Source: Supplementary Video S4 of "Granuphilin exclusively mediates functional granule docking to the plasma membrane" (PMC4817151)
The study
The authors image insulin granules near the plasma membrane of living mouse pancreatic β cells by total internal reflection fluorescence microscopy (TIRFM), and compare the behaviour of granules with and without granuphilin, a Rab27 effector protein.

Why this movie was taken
It is one example from the fusion assay, in which cells are depolarised with 60 mM KCl at 37 °C. The cells are a granuphilin-null β-cell line infected with adenoviruses for Insulin-Venus (granule cargo; Venus is dimmed by the acidic granule interior) and Kusabira-Orange-granuphilin. TIRFM shows only a thin layer above the coverslip (calculated depth 100 nm). Three panels show the same small field: by colour match, left is probably Insulin-Venus, middle Kusabira-Orange-granuphilin (both grey), right the merge (insulin green, granuphilin red); the panels are unlabelled. Frames are 103 ms apart; the printed clock runs from 0 to 4.12 s, and its zero relative to stimulation is not stated. Scale bar length not stated.

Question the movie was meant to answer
How do the insulin signals in this field change over time, and is granuphilin signal present or absent at the same positions?

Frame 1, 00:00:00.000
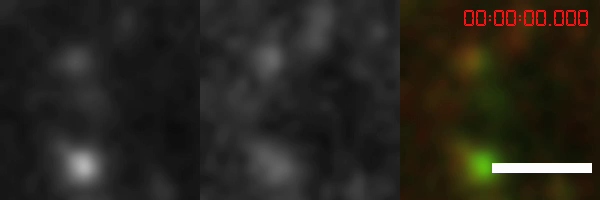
The β cell stores insulin in acidic dense-core granules, some of which are held beneath the plasma membrane. When the cell is depolarised, voltage-gated calcium channels open, and the calcium entry drives SNARE-mediated fusion, releasing insulin. From other work, granuphilin binds Rab27a on the granule and the syntaxin-1a/Munc18-1 complex on the membrane, so it docks granules stably while also restraining their fusion [PMC10511056]. Here Kusabira-Orange-granuphilin is put back into cells lacking their own, so the experiment can ask whether a granule that fuses carries it. Fusion should appear as a sudden Insulin-Venus flash, as the interior is neutralised and Venus brightens, followed by loss as cargo escapes.

In this frame two insulin spots, probably single granules, lie within the evanescent layer. The dimmer one coincides with a compact granuphilin spot, as expected of a docked, granuphilin-bearing granule. The brighter one overlaps a more diffuse, elongated granuphilin patch that is not clearly centred on it, so its association is less certain. Its brightness could reflect more cargo, closeness to the membrane or a less acidic interior; one frame cannot separate these. Between them lies faint insulin signal with little granuphilin, perhaps a deeper granule. Farther off, granuphilin forms another patch over only very faint insulin. No fusion can be judged yet.

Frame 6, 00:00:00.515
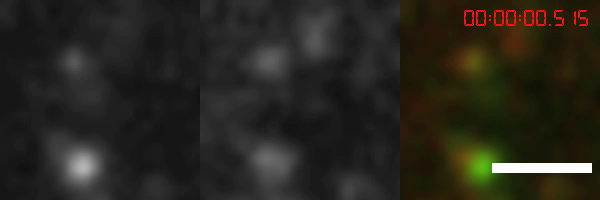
Neither insulin granule fuses over this half second. Both stay in place at nearly constant Insulin-Venus brightness, with no flash and no spreading cloud of cargo, so both are probably still closed and held close to the membrane. Tethering to syntaxin-1a/Munc18-1 through granuphilin would explain this immobility, but the actin cortex or other tethers could too.

The dimmer granule keeps its granuphilin spot throughout, which makes chance overlap less likely and supports a granuphilin-bearing docked granule. Beside the brighter granule, granuphilin also persists, but its patch changes outline from frame to frame, no more than expected from noise in a weak signal. That patch extends over a faint insulin shoulder on the side away from the granule's centre. This refines the first note: a second, dim granule may sit against the bright one and carry part of the granuphilin, leaving the bright granule's own share uncertain.

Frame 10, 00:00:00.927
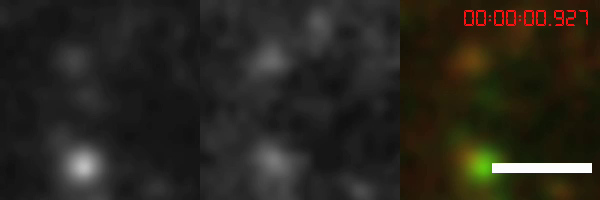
Neither insulin granule fuses in this interval. The bright granule holds its position and Insulin-Venus level, so it still behaves like a closed granule retained near the membrane, and granuphilin stays beside it, still weighted toward the faint insulin shoulder.

The dimmer granule's Insulin-Venus fades slightly, mostly in the last two frames, while its granuphilin spot stays in place. No flash or spreading cloud precedes the fading, so cargo release is unlikely. A small retreat from the membrane could dim it, but should also weaken granuphilin carried on the same granule. Bleaching should affect the bright granule too, and that one is steady. With so weak a signal, noise remains the simplest explanation unless the decline continues.

The faint insulin signal between the two granules persists, with little granuphilin and no clear approach to the membrane. The separate granuphilin patch also persists, though it flickers. Very faint insulin recurs beneath it, so it may mark a docked granule with little visible Venus; granuphilin on the plasma membrane remains possible.

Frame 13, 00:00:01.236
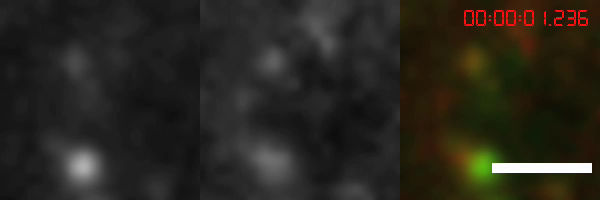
Neither insulin granule fuses here: both hold their positions, with no Insulin-Venus flash and no spreading cargo. The dimmer granule's earlier fading does not continue. Its insulin signal stays weak but level, and its granuphilin spot remains compact and coincident, which favours noise over retreat or cargo loss and fits a granule still docked with granuphilin.

The granuphilin beside the bright granule overlaps its centre more in the middle frames, then leans toward the faint insulin shoulder again. A reversal within 0.2 s is within the flicker of this signal, so whether the bright granule carries granuphilin itself is still unresolved.

The faint insulin signal between the granules now looks like a diffuse streak rather than a spot. That weakens the earlier idea of a single deeper granule; it could be a mobile granule, several deep ones or background. The separate granuphilin patch spreads and weakens slightly, then recovers, while the very faint insulin beneath it stays level, so the change is no sign of a granule leaving or arriving.

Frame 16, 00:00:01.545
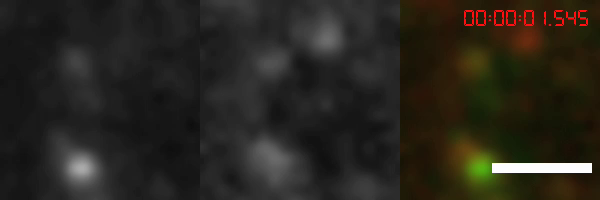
Both insulin granules remain unfused: they hold their positions with no Insulin-Venus flash or spreading cargo. The bright granule is slightly dimmer in the last frame, too small a change to read as release or retreat. Granuphilin stays with the dimmer granule, again consistent with stable docking.

Beside the bright granule, granuphilin stretches along the line joining the faint insulin shoulder to the granule's centre, then leans back toward the shoulder. The shoulder itself persists, which strengthens the idea of a second, dim granule there carrying much of this granuphilin. The two lie too close together to tell whether the bright granule has its own share.

The separate granuphilin patch brightens at 1.339 s and stays raised through 1.545 s, ending as a compact spot at least as bright as the dimmer granule's. The very faint insulin there does not rise with it, so a granule moving closer to the membrane is unlikely; more granuphilin gathering at the site, or an unusually large flicker, fits better.

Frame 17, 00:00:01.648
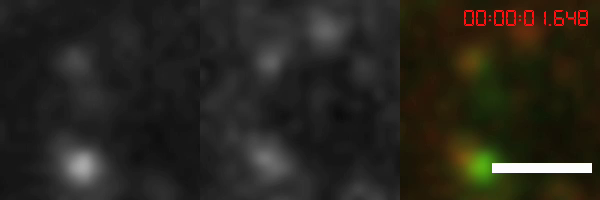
Neither insulin granule fuses in this 0.1 s step. Both keep their places with nearly unchanged Insulin-Venus, so the slight dimming suspected in the bright granule has not developed into cargo loss or retreat.

The dimmer granule's granuphilin looks tighter and a little brighter while its insulin stays level. A change this small is within the flicker seen before, so it does not show recruitment; the continued overlap still fits a docked, granuphilin-bearing granule. Beside the bright granule, granuphilin again peaks toward the faint insulin shoulder, with a weaker extension toward the granule's centre, leaving that granule's own share unresolved.

The separate granuphilin patch stays brighter than usual, as it has since 1.339 s, still over only very faint Venus. The faint insulin between the granules remains diffuse and poor in granuphilin, with no compact spot to suggest that a granule has arrived at the membrane.

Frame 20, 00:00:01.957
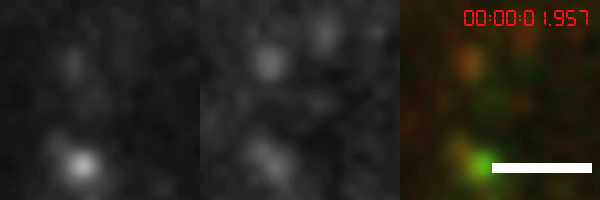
Neither insulin granule fuses over these 0.3 s. The bright granule keeps its place and Insulin-Venus level within its usual variation, with no flash or spreading cargo, so it still behaves as a closed granule held near the membrane.

The granuphilin beside it now separates into two lobes in the last two frames: one lies near the faint insulin shoulder, the other close to the bright granule's centre. The shoulder also stands out more clearly in the last frame. This favours two neighbouring granules, each with some granuphilin, over one dim granule carrying it all, but two frames of such weak signal are not decisive.

At the dimmer granule, granuphilin ends broader and somewhat brighter while insulin is slightly weaker. Opposite changes argue against the whole granule moving toward or away from the membrane; flicker is the likeliest cause, and docking appears unchanged. The separate granuphilin patch stays raised until 1.751 s, then loosens and dims to its usual level, so its brightening lasted about 0.4 s and was no lasting change.

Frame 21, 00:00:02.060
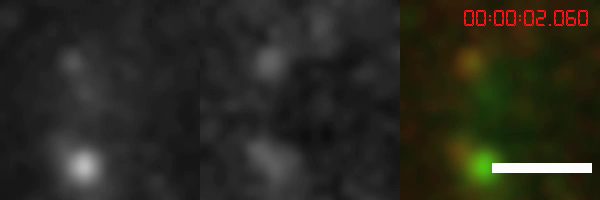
A granule has probably just fused beside the line between the two established granules. Within one 0.1 s step, Insulin-Venus rises over a broad area, several times more than in any earlier step. The rise forms a rounded cloud about four times as wide as a single granule. It peaks broadly over the faint streak and the clear area next to it, on the side away from the granules, and fades outward in all directions. Neutralised cargo spreading from an opened granule explains this shape. A deep granule nearing the membrane would give a compact spot, and a field-wide flicker would have no centre.

No discrete granule was visible at the cloud's centre beforehand, and no sharp flash precedes the haze. Release was therefore fast enough for much of the cargo to leave its site within one frame. Granuphilin near the cloud's centre stays at background and shows no matching change, so the fusing granule carried little or none that can be detected.

Both established granules keep their places and look slightly brighter, as expected beneath the overlying cloud. The dimmer one still coincides with granuphilin. Beside the bright one, the two granuphilin lobes blur back into one patch.

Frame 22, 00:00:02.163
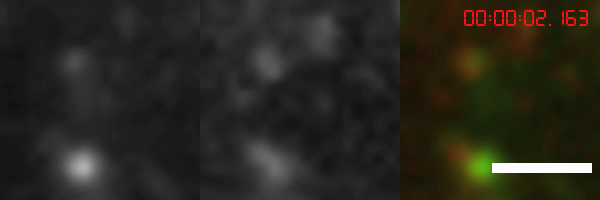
The released insulin disperses. The cloud's central peak collapses within one 0.1 s step, but Insulin-Venus across the field stays above its earlier level, nearly evenly spread and somewhat stronger on the side away from the two granules. A sharp central rise followed by a flatter, wider haze is what diffusing cargo should produce, and it strengthens the reading of a fusion at 2.060 s. Flicker or a deep granule moving briefly would not leave the surroundings raised.

The insulin streak between the granules is still visible, though slightly weaker against its surroundings, so it cannot be said whether the fused granule was part of it or one too deep or too dim to see beforehand. Granuphilin at the release site shows no fall, as expected if that granule carried none.

Both established granules stay in place; their slight dimming is mainly the loss of the overlying cloud. The dimmer one keeps overlapping granuphilin, consistent with continued docking. Beside the bright one, granuphilin again extends from the faint insulin shoulder to the granule's centre, so how it is shared remains open.

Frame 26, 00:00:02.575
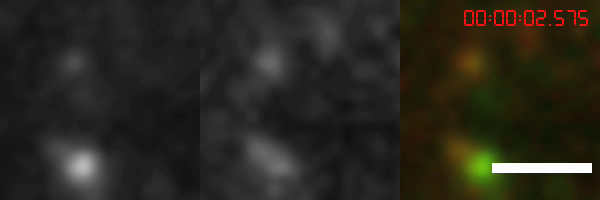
Insulin released at 2.060 s continues to clear over these 0.4 s. A weak, centreless Insulin-Venus haze still covers the field, strongest at 2.266 s and about a third of the first frame's rise by the end. This gradual loss fits cargo diffusing away. The streak between the granules stays faint and poor in granuphilin, slightly weaker against its surroundings than before the release.

Neither established granule fuses: both hold position with no flash, and the bright one's slight dimming reverses by 2.575 s. At the shoulder beside the bright granule, Insulin-Venus stands out a little more from 2.369 s onward, with granuphilin over it throughout. This supports a second, dim, granuphilin-bearing granule there. It may have moved slightly closer to the membrane, though the gain is modest. Granuphilin still stretches from it to the bright granule's centre.

The dimmer granule keeps weak insulin under a compact granuphilin spot whose brightness only flickers, consistent with continued docking. The separate granuphilin patch keeps its place with only small fluctuations.

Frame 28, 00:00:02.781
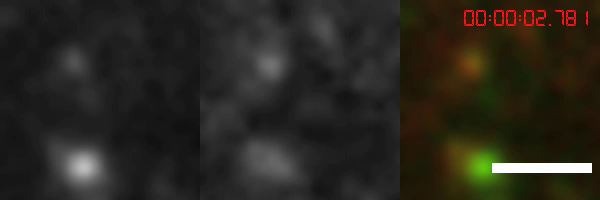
The last haze of released insulin clears: the background is still slightly raised at 2.678 s and back near its earlier level at 2.781 s, about 0.7 s after the fusion. Neither established granule fuses. The bright granule keeps its place and Insulin-Venus level, and the dimmer one stays weak but steady beneath its granuphilin spot, so both still behave as closed granules held near the membrane.

At the shoulder beside the bright granule, insulin reaches slightly farther out at 2.678 s, beyond the granuphilin peak, then draws back and weakens by 2.781 s. The last note's suggestion that a dim granule there had moved closer to the membrane is therefore not supported: the signal has not kept rising. A loosely held granule jittering in place could do this, but so could noise. Granuphilin over the pair looks briefly two-lobed, then merges into one broad patch, so its division between them stays unresolved.

A small granuphilin spot next to the dimmer granule strengthens for one frame without matching insulin and then fades, which is flicker rather than an arriving granule.

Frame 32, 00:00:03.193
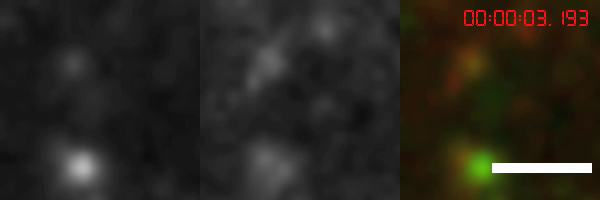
Neither established insulin granule fuses over these 0.4 s, and the background shows no new cloud. The bright granule keeps its place, and its slight Insulin-Venus dimming in the last frame comes with no flash or spreading cargo, so it still behaves as a closed granule. The granuphilin beside it shifts between one broad patch and a weakly two-lobed one reaching both shoulder and centre, which still does not settle how it is shared.

The dimmer granule's insulin stays weak and in place while its granuphilin, compact until 3.090 s, ends with a small extension to one side. Insulin does not follow, so the granule has not moved; nearby membrane granuphilin or noise could explain the extension.

Beside the insulin streak, a faint granuphilin spot stays visible, as it has since the first second, almost without Venus. It lies near the centre of the 2.060 s cloud but has not weakened since. In other work, granuphilin disperses abruptly from a granuphilin-bearing granule when it fuses [PMC10511056], so this spot is unlikely to mark the granule that released; a small membrane cluster fits better. The streak itself remains diffuse, with no sign of a granule arriving or fusing.

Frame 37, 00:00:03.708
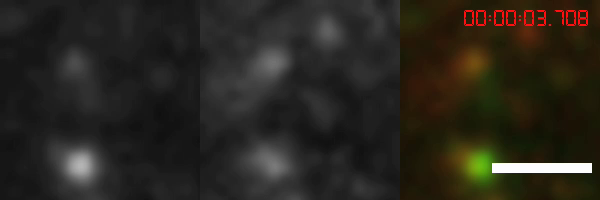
Neither insulin granule fuses over this half second. Both keep their places with no Insulin-Venus flash or spreading cargo, and the bright granule's slight dimming has not progressed, so both still behave as closed granules held near the membrane.

The dimmer granule remains under its granuphilin spot, consistent with stable docking. The two signals are offset slightly, by about a fifth of a spot width, toward the same side as the larger offset at the bright granule. Part of the bright granule's offset could therefore come from imperfect alignment of the two channels. That granuphilin changes from a broad patch to a narrower one, ending with its peak closer to the bright granule but still on the shoulder side. This leaves room for a share on the bright granule without proving it.

The granuphilin extension beside the dimmer granule becomes a diffuse, shifting haze over several frames, without matching insulin. Its recurrence makes a loose membrane or cytosolic pool more plausible than single-frame noise. The insulin streak between the granules gathers briefly into a faint spot at 3.296 s and otherwise stays diffuse and poor in granuphilin, with no cloud like the one at 2.060 s.

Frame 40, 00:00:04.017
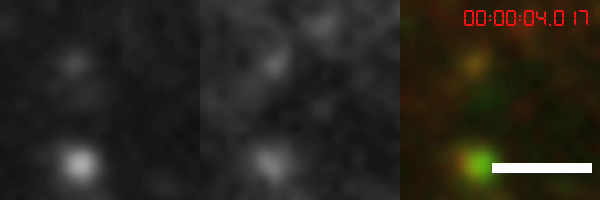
Neither insulin granule fuses over these 0.3 s. The bright granule holds its place and Insulin-Venus level, so after 4 s it still behaves as a closed granule. The release seen at 2.060 s suggests that the cell was already responding, in which case both established granules have stayed closed while a neighbour fused. One clip cannot show whether granuphilin is what restrains them.

The dimmer granule's granuphilin tightens, then weakens and leans to one side in the last frame while insulin stays level. One frame within the usual flicker does not show undocking. The haze beside it narrows briefly into a streak, then spreads again, which fits a loose membrane or cytosolic pool.

Beside the bright granule, granuphilin reaches over its centre at 3.811 s, but its peak remains on the shoulder side, so its share is still unresolved.

Between the granules, insulin gathers into a faint, granuphilin-poor spot at 3.914 s and disperses by the next frame. Unlike at 2.060 s, no cloud spreads and the background does not rise, so this is flicker or a deep granule moving briefly, not fusion.

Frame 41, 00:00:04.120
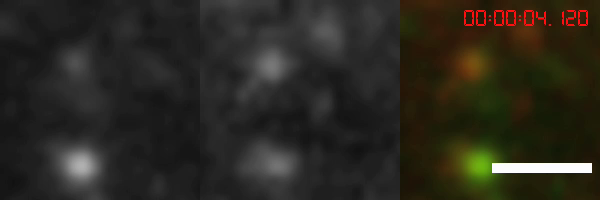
Neither established insulin granule fuses in this last step. Both stay in place, so they are probably still closed after 4.1 s. They look marginally brighter, but so does the whole insulin background, which rises weakly across the field. This rise has no centre between the granules and is about half that of the 2.060 s cloud. It could be insulin drifting in from a fusion outside this small field, or a field-wide fluctuation; one frame cannot tell.

At the dimmer granule, granuphilin strengthens and recentres over the insulin, so the previous frame's lean was flicker, not undocking; the short tail is more of the nearby haze. Beside the bright granule, granuphilin spreads from shoulder to centre with little change in strength, so the bright granule's own share remains unresolved.

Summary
The β cell stores insulin in acidic granules and releases it when calcium entry drives SNARE-mediated fusion. From other work, granuphilin links Rab27a on the granule to syntaxin-1a/Munc18-1 at the plasma membrane, which docks granules but restrains their fusion [PMC10511056]. Fusion should brighten Insulin-Venus as the interior is neutralised, then dim it as cargo spreads and escapes.

One granule probably fuses at 2.060 s, beside the line between two established granules. Insulin-Venus rises there within one frame as a rounded cloud about four times as wide as a granule. Its peak collapses by 2.163 s, and the remaining haze flattens across the field and clears by about 2.78 s. The two established granules stay beneath the membrane from 0 to 4.12 s without losing cargo, so both are probably still closed. The dimmer one overlaps granuphilin throughout, as expected of stable docking. The brighter one lies beside a faint insulin shoulder, and granuphilin covers both. A second, weaker and centreless insulin rise appears only in the last frame.

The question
Insulin is steady at the two established granules, where granuphilin is present: over the dimmer one throughout, and over the brighter one and its shoulder. The insulin signal that changes, at 2.060 s, comes from a place where granuphilin stays near background before, during and after. The granule that fused therefore carried little or no detectable granuphilin. This fits other work in which granuphilin-negative granules are more mobile and fusogenic, and in which granules invisible until fusion carry no granuphilin [PMC9988257]. Limits remain. No sharp flash is resolved, the cloud's source can be placed only to about one granule width, and a few granuphilin molecules would be missed. A faint granuphilin spot lies near the cloud's centre, but it has almost no insulin and does not weaken after the release. The granule may have been invisible beforehand or part of the faint insulin streak, which weakens only slightly afterwards.

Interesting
The released insulin appears already spread in its first frame, with no compact flash. Perhaps the pore opened wide and cargo left within 0.1 s, or the granule held little Venus. I am fairly confident of the fusion, less so of its speed. Faster imaging with a pH-insensitive cargo tag beside Venus would separate pore opening from cargo loss.

The faint shoulder beside the bright granule recurs, and averaged over the first 3 s the granuphilin there resolves into two parts, one near each insulin signal. This favours two adjacent granules that each carry granuphilin. Confidence is moderate, because they overlap and the channels may be slightly misaligned; super-resolution imaging could separate them.

A separate granuphilin patch lies over very faint but persistent insulin. It brightens for about 0.4 s from 1.339 s without more insulin. It may be a docked granule with little visible Venus that briefly gathers granuphilin, or a membrane cluster. Confidence is low. A third colour marking syntaxin-1a or a granule membrane protein would help, as would a Rab27a-binding mutant of granuphilin.

